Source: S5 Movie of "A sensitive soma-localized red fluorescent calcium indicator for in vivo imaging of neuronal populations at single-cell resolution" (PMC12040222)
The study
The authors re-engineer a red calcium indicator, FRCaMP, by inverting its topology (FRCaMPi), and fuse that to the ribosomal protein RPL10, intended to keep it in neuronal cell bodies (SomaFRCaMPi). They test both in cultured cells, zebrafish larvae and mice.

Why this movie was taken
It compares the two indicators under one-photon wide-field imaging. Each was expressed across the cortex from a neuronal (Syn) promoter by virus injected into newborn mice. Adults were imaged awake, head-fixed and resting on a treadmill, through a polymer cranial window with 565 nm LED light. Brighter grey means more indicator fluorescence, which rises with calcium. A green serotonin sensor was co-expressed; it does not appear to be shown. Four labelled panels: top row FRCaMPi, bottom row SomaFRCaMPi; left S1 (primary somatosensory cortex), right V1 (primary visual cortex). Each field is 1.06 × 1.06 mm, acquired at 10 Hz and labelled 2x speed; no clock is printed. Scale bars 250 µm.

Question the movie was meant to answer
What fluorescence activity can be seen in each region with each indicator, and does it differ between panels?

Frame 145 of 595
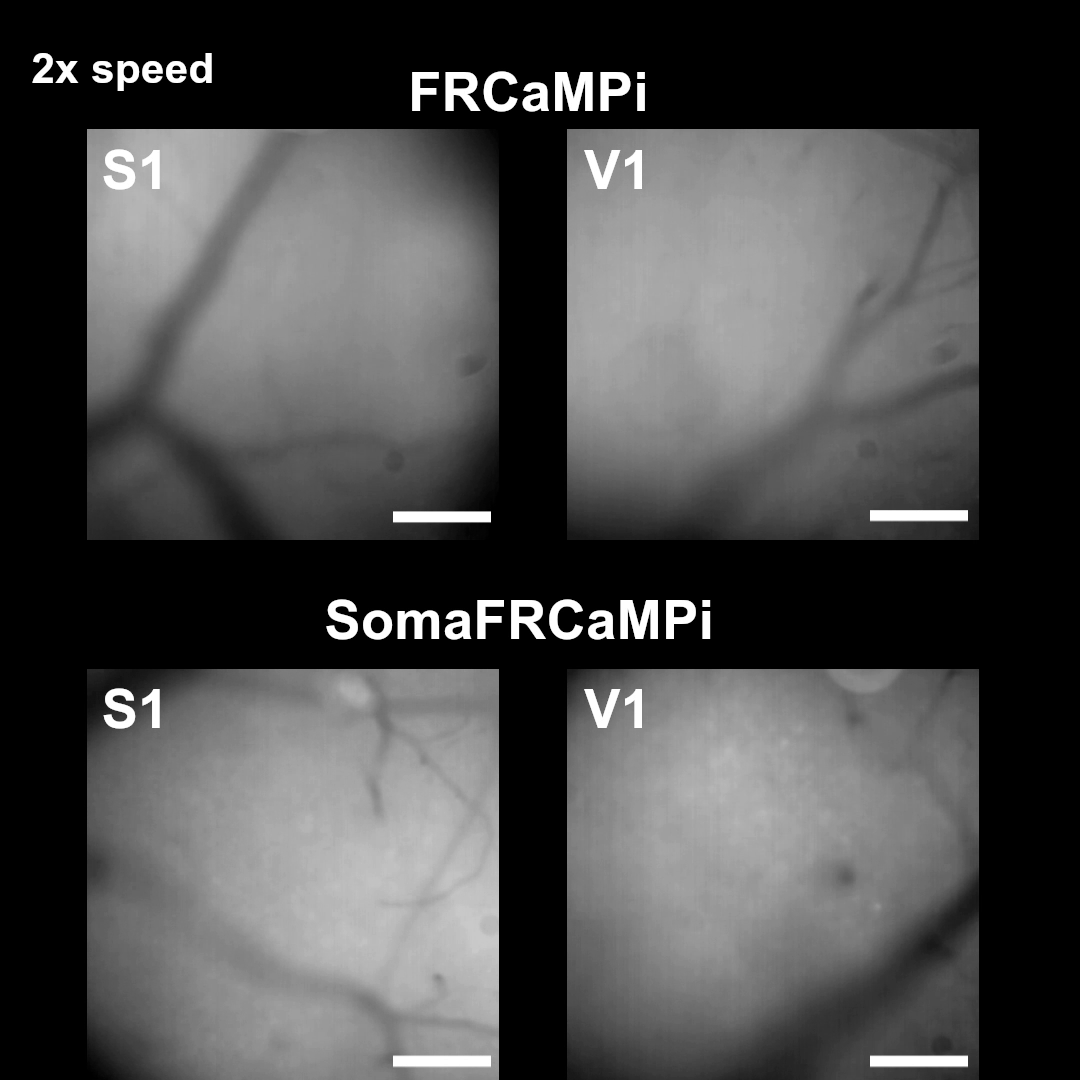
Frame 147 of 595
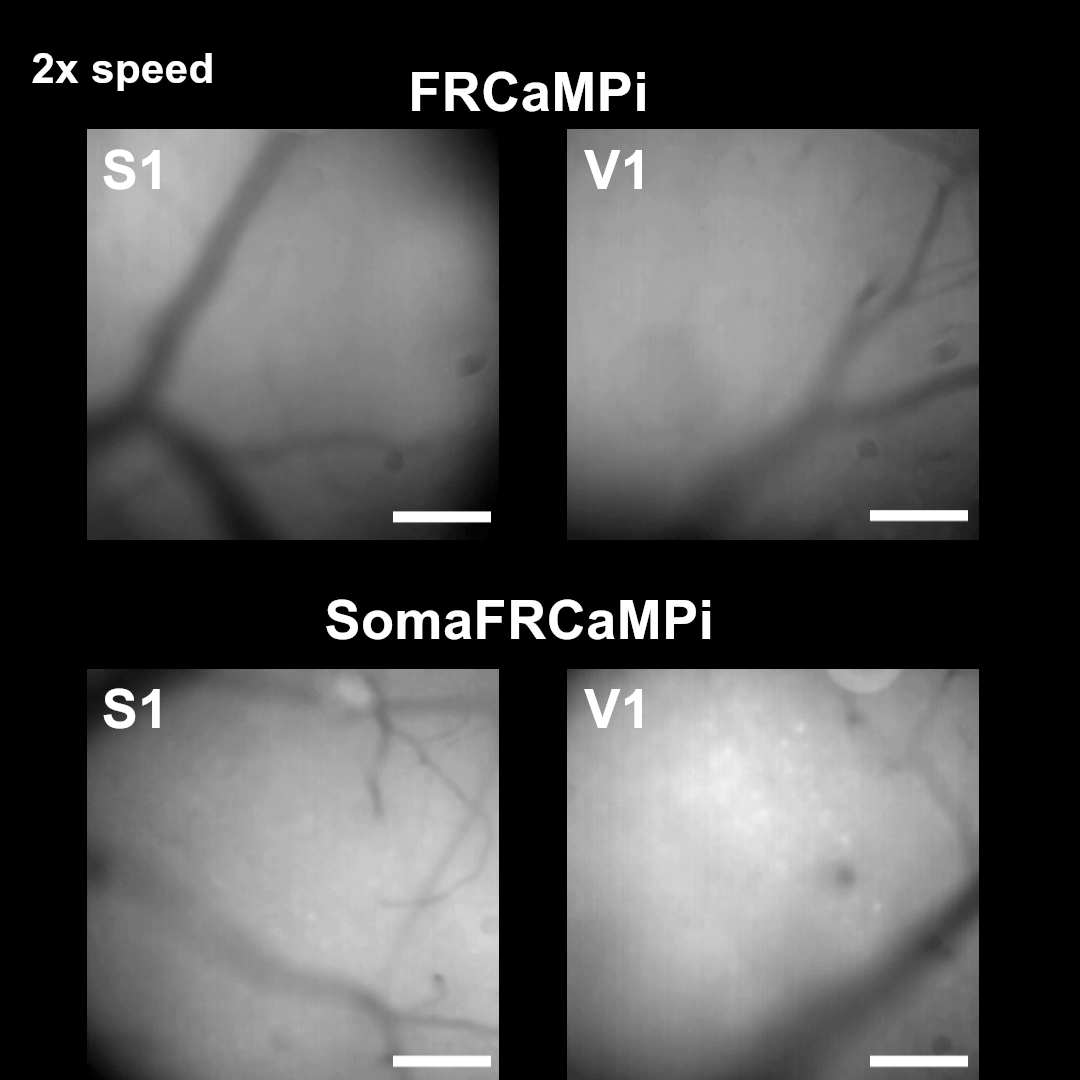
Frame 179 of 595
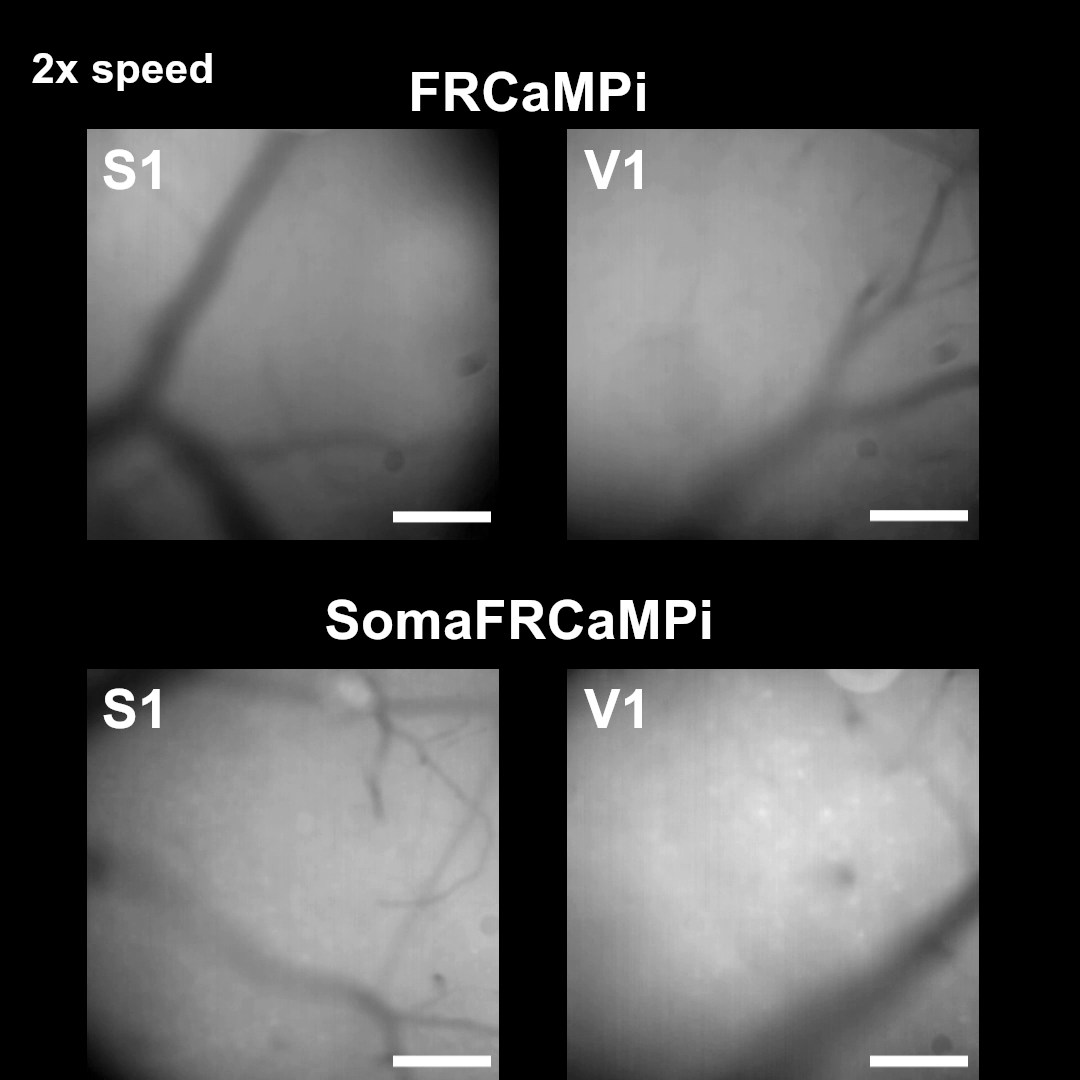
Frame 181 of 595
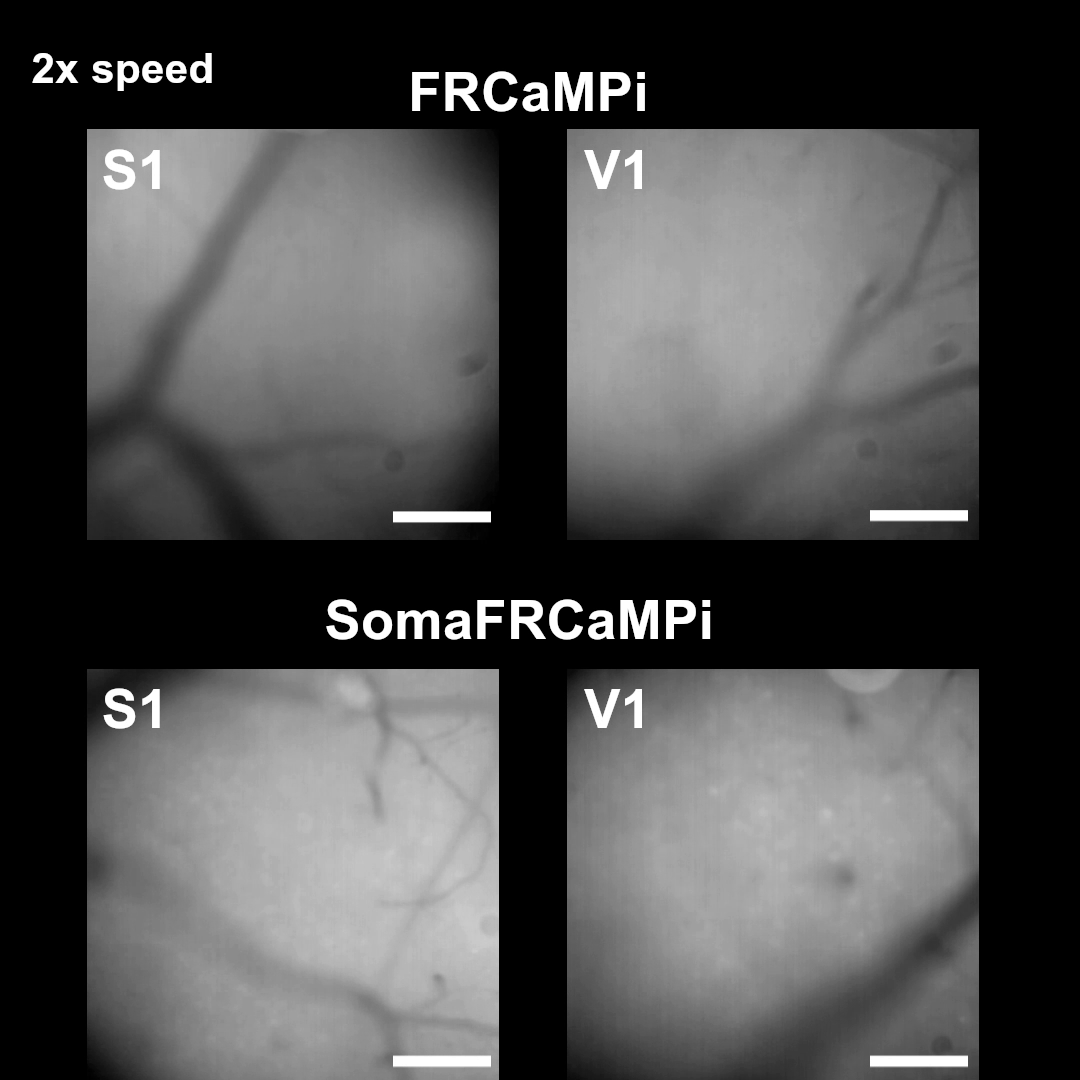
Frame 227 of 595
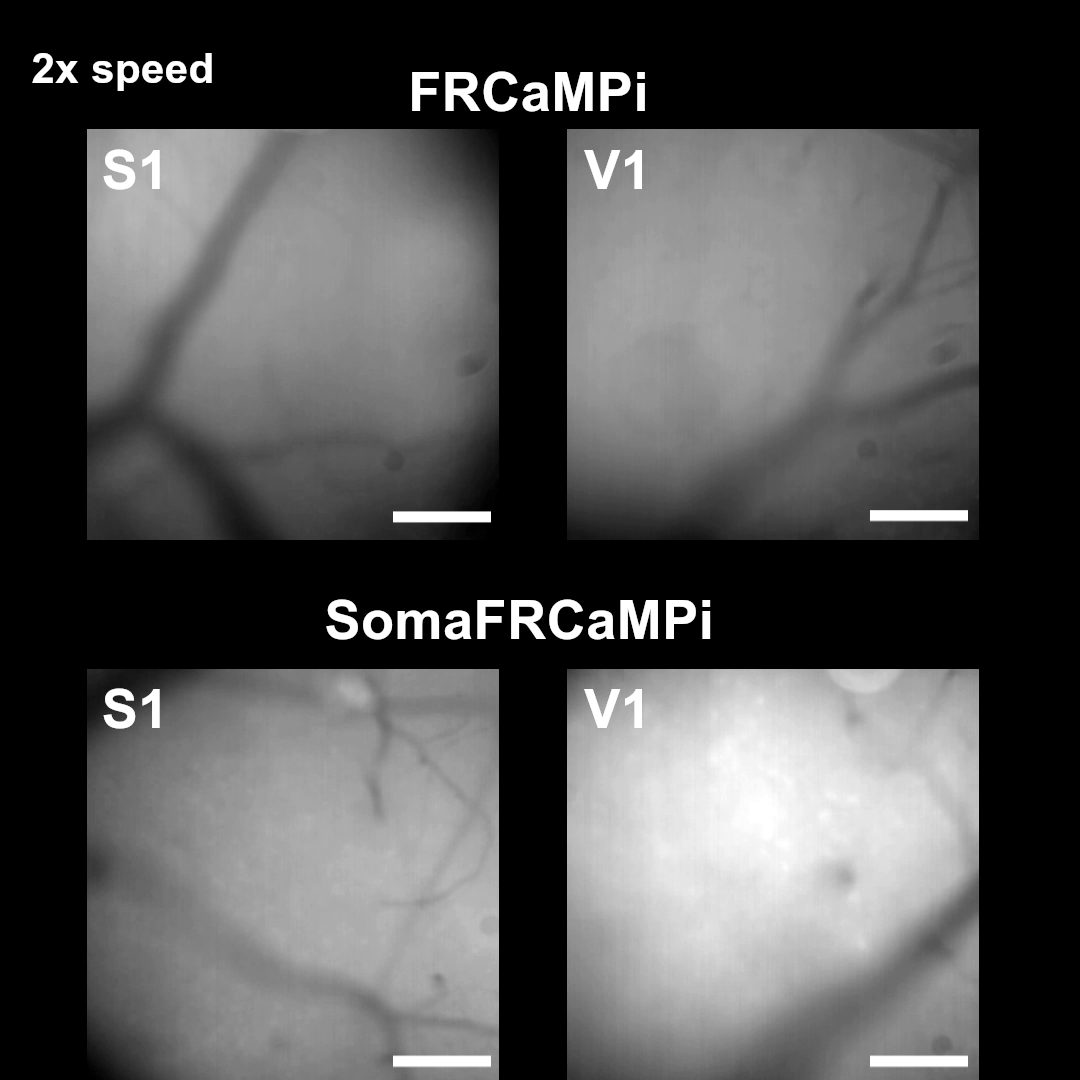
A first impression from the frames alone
The largest V1 bout appears to grow from a small patch still lit during the preceding dip, then shift across the field. Seen: at frame 145 most of the field is dim, but an upper-middle patch with several somata stays brighter. At 147 that patch is the brightest area, and by 153 the glow saturates much of the middle. The notes measure a centre shift of about 0.2-0.25 mm in about 0.6 s while the first area dims. Inference: a residually active local population may seed recruitment of its neighbours. At roughly 0.4 mm/s this is slow for conduction along cortical axons, so stepwise recruitment, a slow change in excitability or haemodynamic distortion should be considered. Display saturation makes the path approximate.

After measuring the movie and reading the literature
Fast rolling V1 brightening, not a lingering seed
The largest brightening in one mouse visual cortex recording starts in the upper-middle of the view and covers the whole millimetre within about 0.2 seconds, but that patch had dimmed with everything else just before, and across 31 such rises leftover brightness did not mark where the next one began.

Two limits come first. This movie has no haemodynamic correction, behaviour trace or raw intensities, so the cause of the brightening is untested. And a simultaneous rise differing only in local gain reproduces this bout's threshold onset spread (0.115 against 0.122 s), so I give no wave speed for it.

The first reader saw the largest V1 brightening grow from a patch that had stayed lit through the preceding dip, then drift at about 0.4 mm/s. The drift is there: the brightest area moves about 0.2 mm in 0.6 s. The lingering patch mostly is not. Frame 144 is the trough, and there the patch had dimmed with the field, to 0.85 of its median, against 0.88 at the left and 0.77 at the right. Frame 145, where it looks lit, is the first image of the rise. Some single cells were lit at the trough, 8 of 68 in the patch and 3 of 92 elsewhere, a borderline excess of mostly fading cells.

The upper-middle region does lead. By 145 it had completed 40% of its two-frame rise, against 2 to 19% at left and right. These images are unclipped and the tissue does not shift sideways. If the right side was still falling from the earlier event, the lead shrinks, to 44% against about 30%, but remains. One image later nearly everything has risen. The slower drift follows because the right plateaus later, the patch fades sooner and the display clips. A single fixed pattern holds 99% of the variance on unclipped pixels, so a wave and two regions of different timing cannot be told apart.

Leftover activity did not predict where rises begin. Over 31 rises the average relation with trough brightness was opposite in sign to seeding, though that test leans this way by construction, and 8 of 31, this bout included, had the seeding sign. Lit cells showed no relation.

Most rises in this panel are slower: 14 of 31 spread over 0.2 s or less. Onsets exceed the gain-only spread in 26 of 31, with 10 rightward and 9 leftward among the 19 well-fitted ones. Regional staggering is therefore common in this one recording, with no fixed origin.

The paper uses the movie only to show more spiking cells. Bursts that begin at shifting foci and spread within about 100 ms are described under isoflurane (PMC7835516), and propagating slow waves also occur in resting wakefulness (PMC5401891). What is left is a small case of a known kind.

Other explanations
1. Residually active population seeds the bout: about 5%. For: 8/68 vs 3/92 lit somata (p = 0.055), 1 bout; bout-144 trough brightness rho -0.20 and soma rho -0.11 have the seed sign; 8 of 31 bouts do for brightness. Against: mean brightness rho +0.21 over 31 rises; mean soma rho +0.05; patch somata stepped no more than surroundings at 145 (31.6 vs 31.4). The brightness test is biased toward positive rho (room to rise), and rises overlap (20 independent), so this is failure to support, not disproof.
2. Travelling wave: about 35%, overlapping the main account. For: 26/31 rises exceed the gain-only spread; 19/31 have R2 of at least 0.5. Against: this bout barely exceeds the null, one or two frames resolve it, one pattern holds 99%; zero-lag left-right correlation peak over the movie (0.84).
3. Two fixed regions with different latency and decay: about 35%, overlapping; not separable from 2 here.
4. Simultaneous onset, with the right still falling from the earlier event: about 15%. Full carry-over shrinks the lead to 0.44 vs 0.27-0.31.
5. Haemodynamics as main cause: about 10%; not testable here. A rise of 59 grey in 0.2 s is fast for blood volume (general knowledge).
6. Illumination, motion, encoding: about 5%; a global dim cannot make a local lead.
7. Saturation: shapes frames 148-157, not 145-147.

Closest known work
Nearest opened: PMC7835516 (passages read). Wide-field calcium imaging of isoflurane bursts in rats; onset at a shifting, variable focus, then spread typically within 100 ms. Same: variable start, fast contiguous spread. Differs: anaesthetised rats, both hemispheres, 40-120 Hz. Left as new: only the setting (awake resting mouse V1, 1 mm field, soma-targeted red indicator).
PMC5401891 (passages read): voltage imaging in mice; propagating slow-wave motifs, also stated for resting wakefulness; faster toward awakening. Differs: voltage, cortex-wide.
PMC10991327 (passages read): standing and travelling waves in spontaneous calcium signals of awake mice; cortex-wide.
PMC8632658 (passages read): general statement that spontaneous activity makes propagating waves; no matching V1 onset map.
PMC5550430 (abstract only): V1 seizure events start as standing waves; pharmacological.

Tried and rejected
Residual glow and residual somata as seed: no support over 31 rises. Threshold-based speed of about 10 mm/s for this bout: withdrawn, since a gain-only null gives the same spread. A general claim that V1 bouts fill the field within 0.2 s: withdrawn, 14 of 31. First somatic detection (2 candidates, label-dominated) redone with masking, 160 somata. Motion: at most 0.1 px. Saturation as cause of onset: frames 145 and 147 unclipped. Dip rate against the 0.75 s indicator decay: abandoned, black level unknown. First PCA crashed on white overlay; rerun.

